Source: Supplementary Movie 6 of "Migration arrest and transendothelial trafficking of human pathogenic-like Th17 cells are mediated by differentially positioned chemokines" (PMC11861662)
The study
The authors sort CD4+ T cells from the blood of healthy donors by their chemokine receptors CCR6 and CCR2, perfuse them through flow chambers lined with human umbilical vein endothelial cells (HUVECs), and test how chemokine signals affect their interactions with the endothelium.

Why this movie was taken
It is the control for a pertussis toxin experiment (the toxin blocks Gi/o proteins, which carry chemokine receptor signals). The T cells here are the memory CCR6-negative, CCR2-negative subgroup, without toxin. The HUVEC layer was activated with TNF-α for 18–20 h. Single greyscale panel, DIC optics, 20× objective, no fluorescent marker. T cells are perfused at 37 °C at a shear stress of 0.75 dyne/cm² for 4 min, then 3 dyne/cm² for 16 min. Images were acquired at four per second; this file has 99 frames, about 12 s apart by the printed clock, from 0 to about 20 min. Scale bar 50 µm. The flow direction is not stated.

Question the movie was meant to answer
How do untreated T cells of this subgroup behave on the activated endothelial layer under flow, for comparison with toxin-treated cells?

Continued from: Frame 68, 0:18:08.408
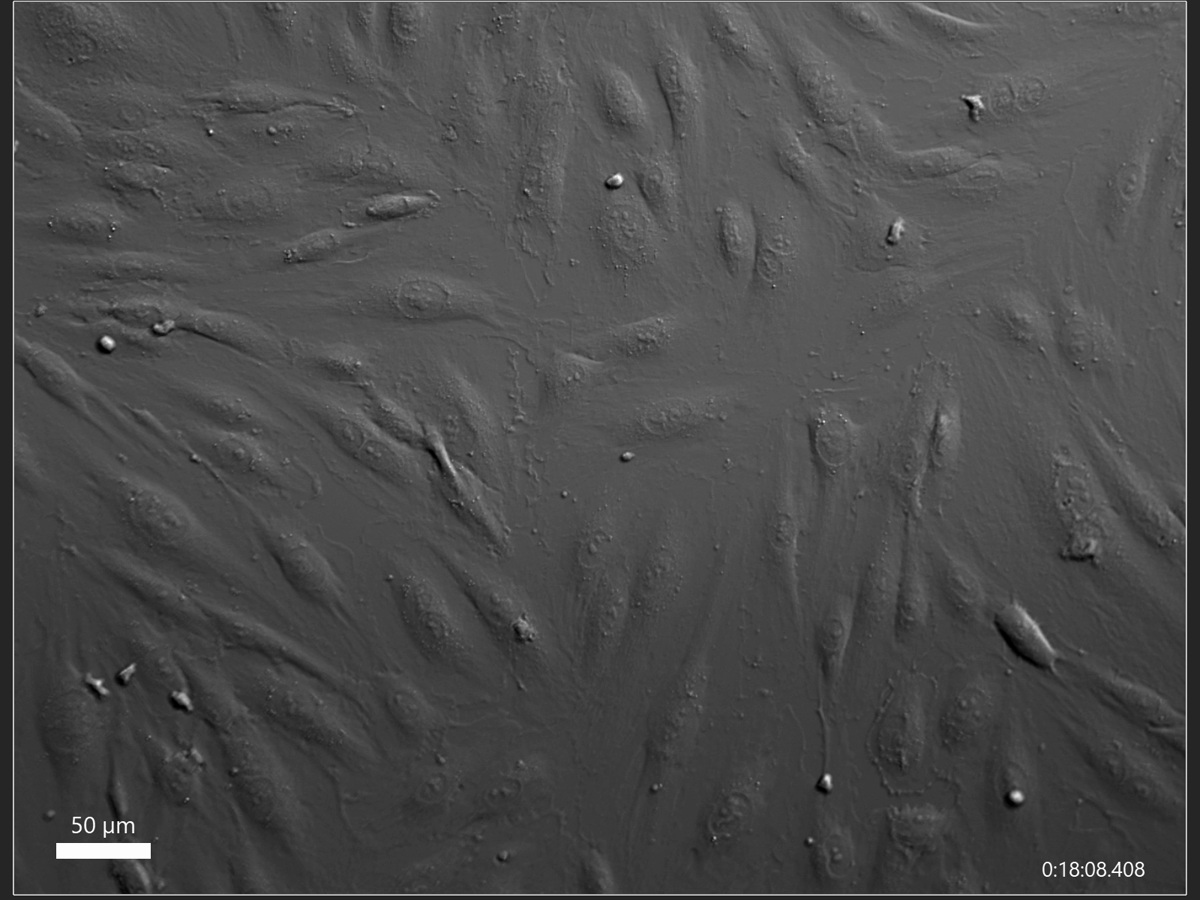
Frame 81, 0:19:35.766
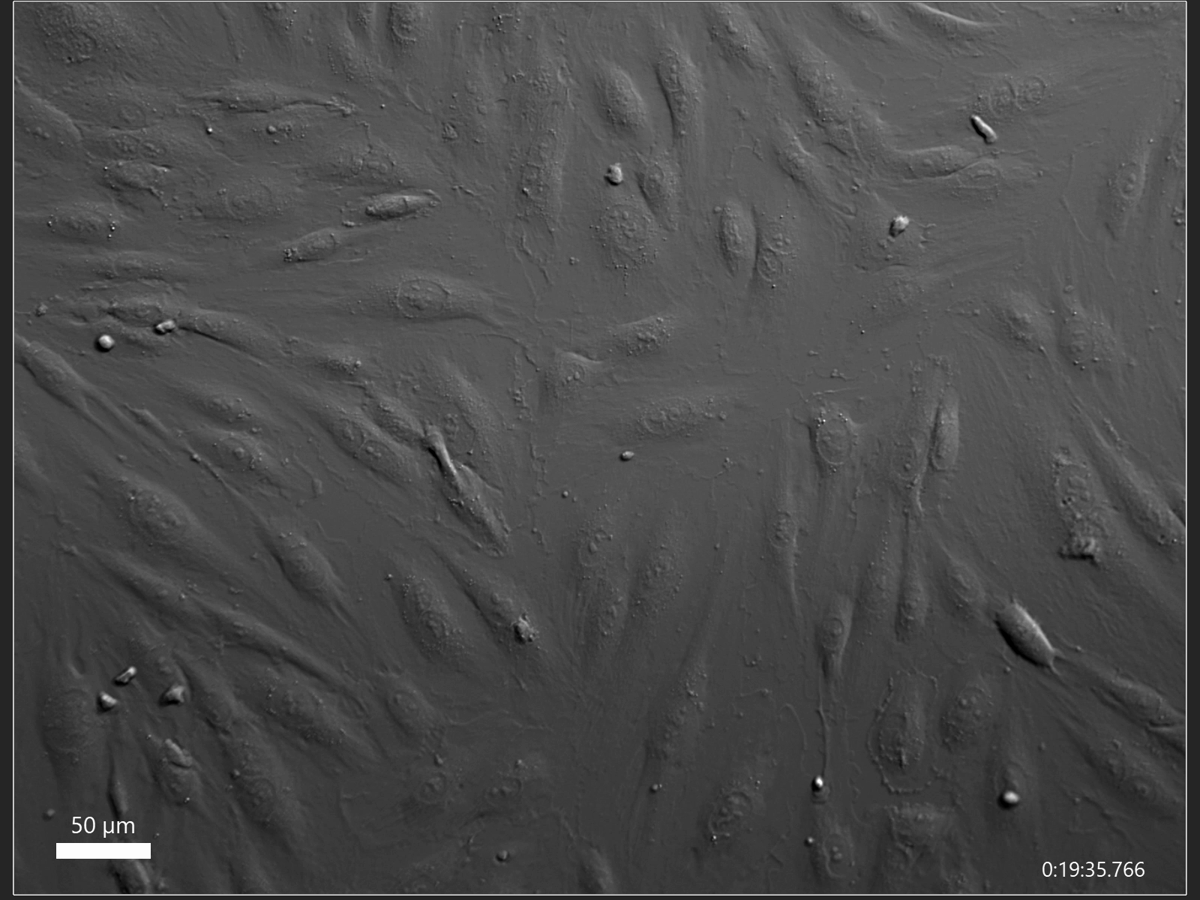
The surviving T cells keep their grip while remodelling: all eleven remain after about 15 min at the higher shear, so adhesion is durable and probably integrin-based. Two of them now look as if they are passing into or under the layer.

The flattened cell over the granular endothelial cell has stayed at low relief throughout this interval and has a smoother, rounded outline, which favours a position beneath the endothelium over brief spreading. A second cell, at the tip of an endothelial process, is changing differently: its round, strongly refracting body shrinks by about a third while a flat, low-relief lobe appears beside it, first as a faint rim at 18:33. The body moves only about 5 µm. Cell volume is probably moving from the exposed body into the flat part, as in early passage through the layer; a broad lamella on top could look similar.

The three-branched cell resolves its competing arms, becoming elongated by 18:33 and rod-like by 19:36. It travels about 13 µm in 87 s, mainly across the presumed flow with a slight upstream component, probably led by one dominant actin-rich front. One of the two neighbours that had extended arms becomes compact and shifts about 11 µm across and upstream, while its companion barely moves. Conversely, a compact cell becomes lobed.

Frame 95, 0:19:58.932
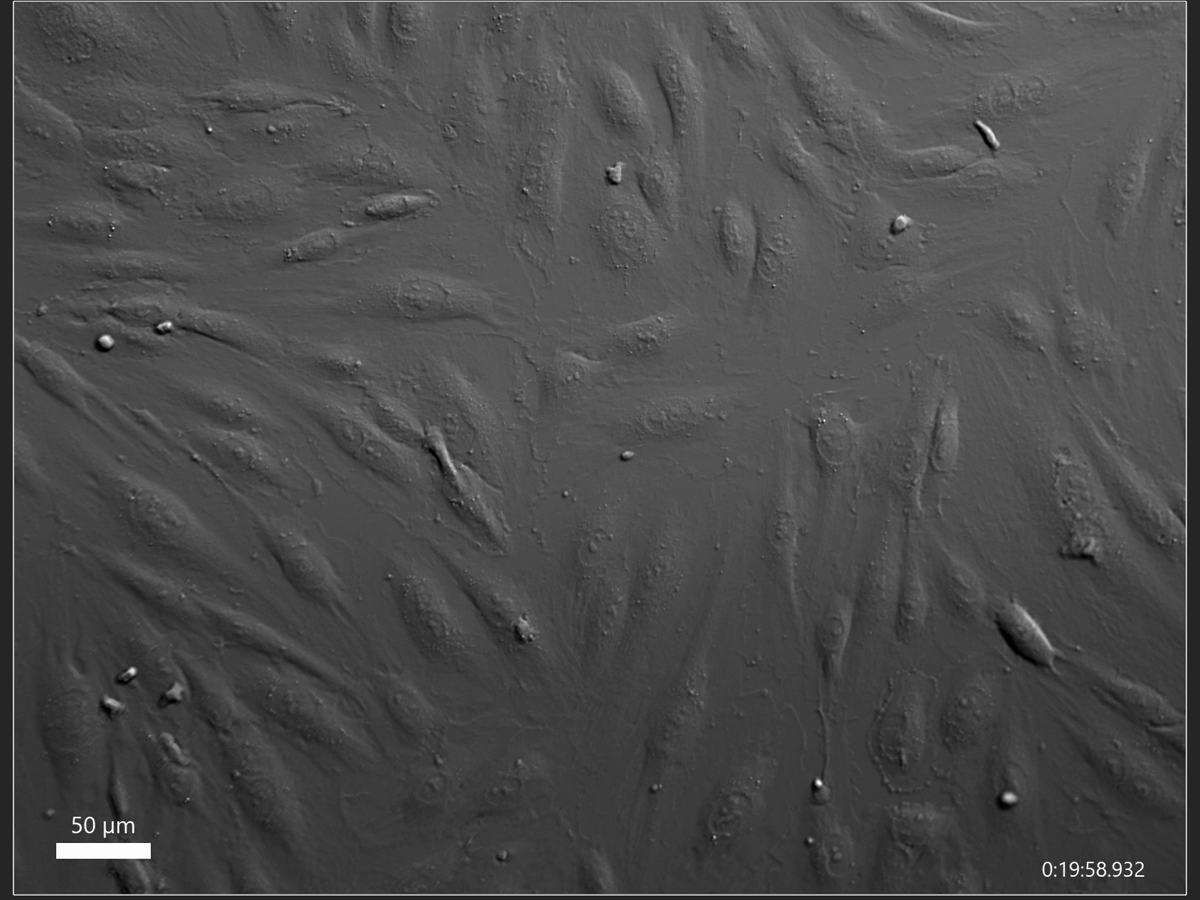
The adherent T cells keep remodelling while holding firm, and the cell at the endothelial process tip continues to transfer into its flat part. Over 23 s its refracting body shrinks by nearly another fifth without moving measurably, while the low-relief lobe beside it grows broader and more distinct, reaching about 8–10 µm across. A slipping cell would shift as a whole, so this is better explained by the T cell squeezing into or under the layer, although spreading on top is not excluded.

All eleven remain, and no new cell arrests or rolls into view. The rod-like cell becomes longer, thinner and slightly bent as it shifts about 4 µm along its long axis, consistent with a leading front advancing ahead of a rear that is still attached. Among the three neighbouring T cells, one lengthens and another changes from a compact wedge to a three-pointed cell, with almost no net travel. Actin is probably pushing out protrusions without one front dominating.

The low-relief cell over the granular endothelial cell shifts a few micrometres and becomes narrower and lobed without regaining relief, as expected of a T cell crawling beneath the endothelium. For the toxin comparison, untreated cells that survive the early losses mostly stay attached, many polarise or crawl, and one or two probably begin or complete crossing.

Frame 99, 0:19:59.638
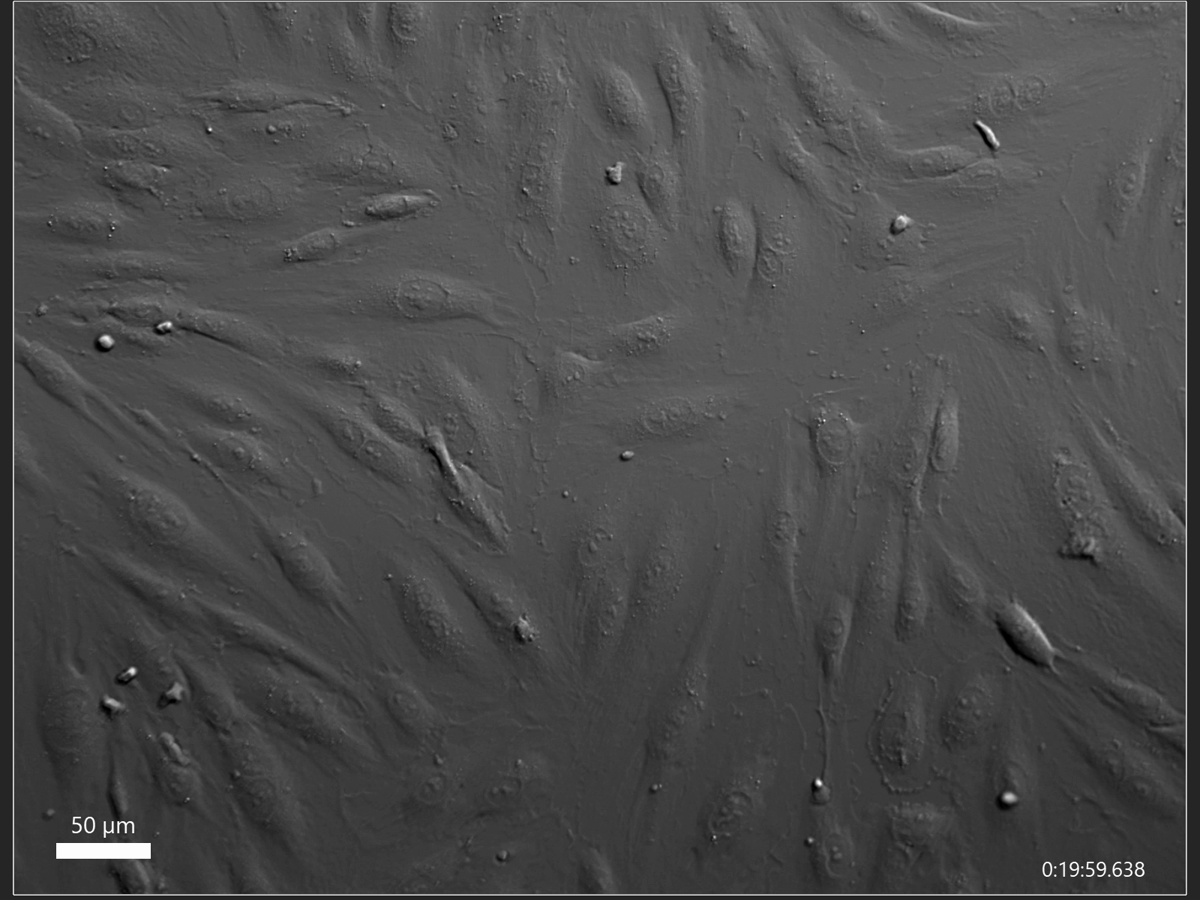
The adherent T cells hold their positions and shapes, and the endothelium is unchanged, as expected over only 0.7 s. The rod-like cell's recent pace of about 0.15–0.2 µm/s would carry it only about 0.1 µm, too little to resolve here, so its apparent stillness does not mean that crawling has stopped. The same holds for the transfer of the process-tip cell into its flat lobe, which took tens of seconds to show.

The interval can rule out faster motion. A cell rolling at the roughly 5–9 µm/s seen before the earlier losses would have shifted at least 3 µm, yet none of the eleven does. Their bonds are therefore holding against the flow, most likely through integrins, although these are unlabelled. No passing T cell is evident either, but such a short window says little about how many still arrive.

The untreated baseline is thus durable adhesion in most captured cells, with reversible spreading and crawling in many. One cell, flat since about 18:20 over the granular endothelial cell, has probably crossed, and another appears part-way; a marker of the endothelial layer would be needed to confirm both.

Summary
TNF-α-activated endothelium captures flowing T cells. In other systems selectins and VCAM-1 slow them, and Gi-dependent chemokine signals activate the integrins that hold them. Here only T cell behaviour can report on these molecules.

The layer began almost free of T cells. About ten had attached by 2:44 at low shear, some stationary, some leaving and some braking or slipping along the presumed flow axis. After shear rose at 4:00 (protocol timing), most held: about fourteen were attached at 4:24 and 5:48. One cell was lost by 7:12, one just after 10:54 and one by 13:29. Each stayed round, slipped slowly, then covered about 80–155 µm in one 17 s step before leaving. No new cell arrested; one other round cell rolled through at 6:38–6:55.

From about 4:24, and in most cells by 11:28, survivors flattened, elongated, formed branches or crawled, often reversibly. This probably reflects actin remodelling on integrin anchors. A few stayed compact. Eleven remained from 15:14 to 19:59. Late on, one flattened in steps and stayed flat, and another began to transfer into a flat lobe, so one or two were probably crossing the endothelium, which itself changed little.

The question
The movie answers this largely. Eleven of the fourteen cells present just after the shear rise are still there at the end (4:24, 5:48, 19:59). Many change shape and some crawl, sometimes upstream (11:28, 15:14, 18:08), while a few remain compact. Untreated cells therefore mostly arrest durably and remodel.

Transendothelial migration is likely but rare: about one cell, possibly two, of fourteen. This laboratory scores stepwise darkening in DIC as transmigration [PMC5869018], and the cell over the granular endothelial cell fits that, losing relief from about 14:40 to 18:20 and not regaining it. Depth is not shown directly. In the paired toxin movie (Supplementary Movie 7), about ten round cells are attached shortly before the shear rise, two remain by 4:37 and one at the end. That fits a need for Gi signalling in firm arrest, though each condition is one field with few cells.

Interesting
1. One T cell crawled tens of micrometres, mainly upstream, between 11:28 and 18:08, while others moved downstream. In other work CD4+ T cells crawl upstream on ICAM-1 and downstream on VCAM-1 alone, and blocking LFA-1 on HUVECs turns them downstream [PMC6527389], so integrin use may differ between cells. Self-propulsion is likely; the integrin explanation is a guess. Tracking with known flow direction and blocking antibodies would test it.

2. All three established cells lost at high shear were round and slipped first, then changed abruptly to rolling at about 5–9 µm/s; one went about 200 µm in all. Incomplete integrin activation could explain this, but three events are few, some round cells held, and identity across the long steps rests on position. Activation-specific integrin antibodies or a calcium reporter could show whether signals differ before loss.

3. Thinning had two outcomes. One T cell lost relief, regained it between about 9:11 and 10:02 and thinned again, perhaps probing for a crossing site or simply spreading. The cell that flattened from about 14:40 did not recover, and the one at the endothelial process tip lost nearly half its refracting body from 18:08 to 19:58 as a flat lobe grew beside it. Why some attempts reverse is unknown. Confocal imaging with labelled T cell membrane and VE-cadherin would separate probing, partial entry and completed crossing.

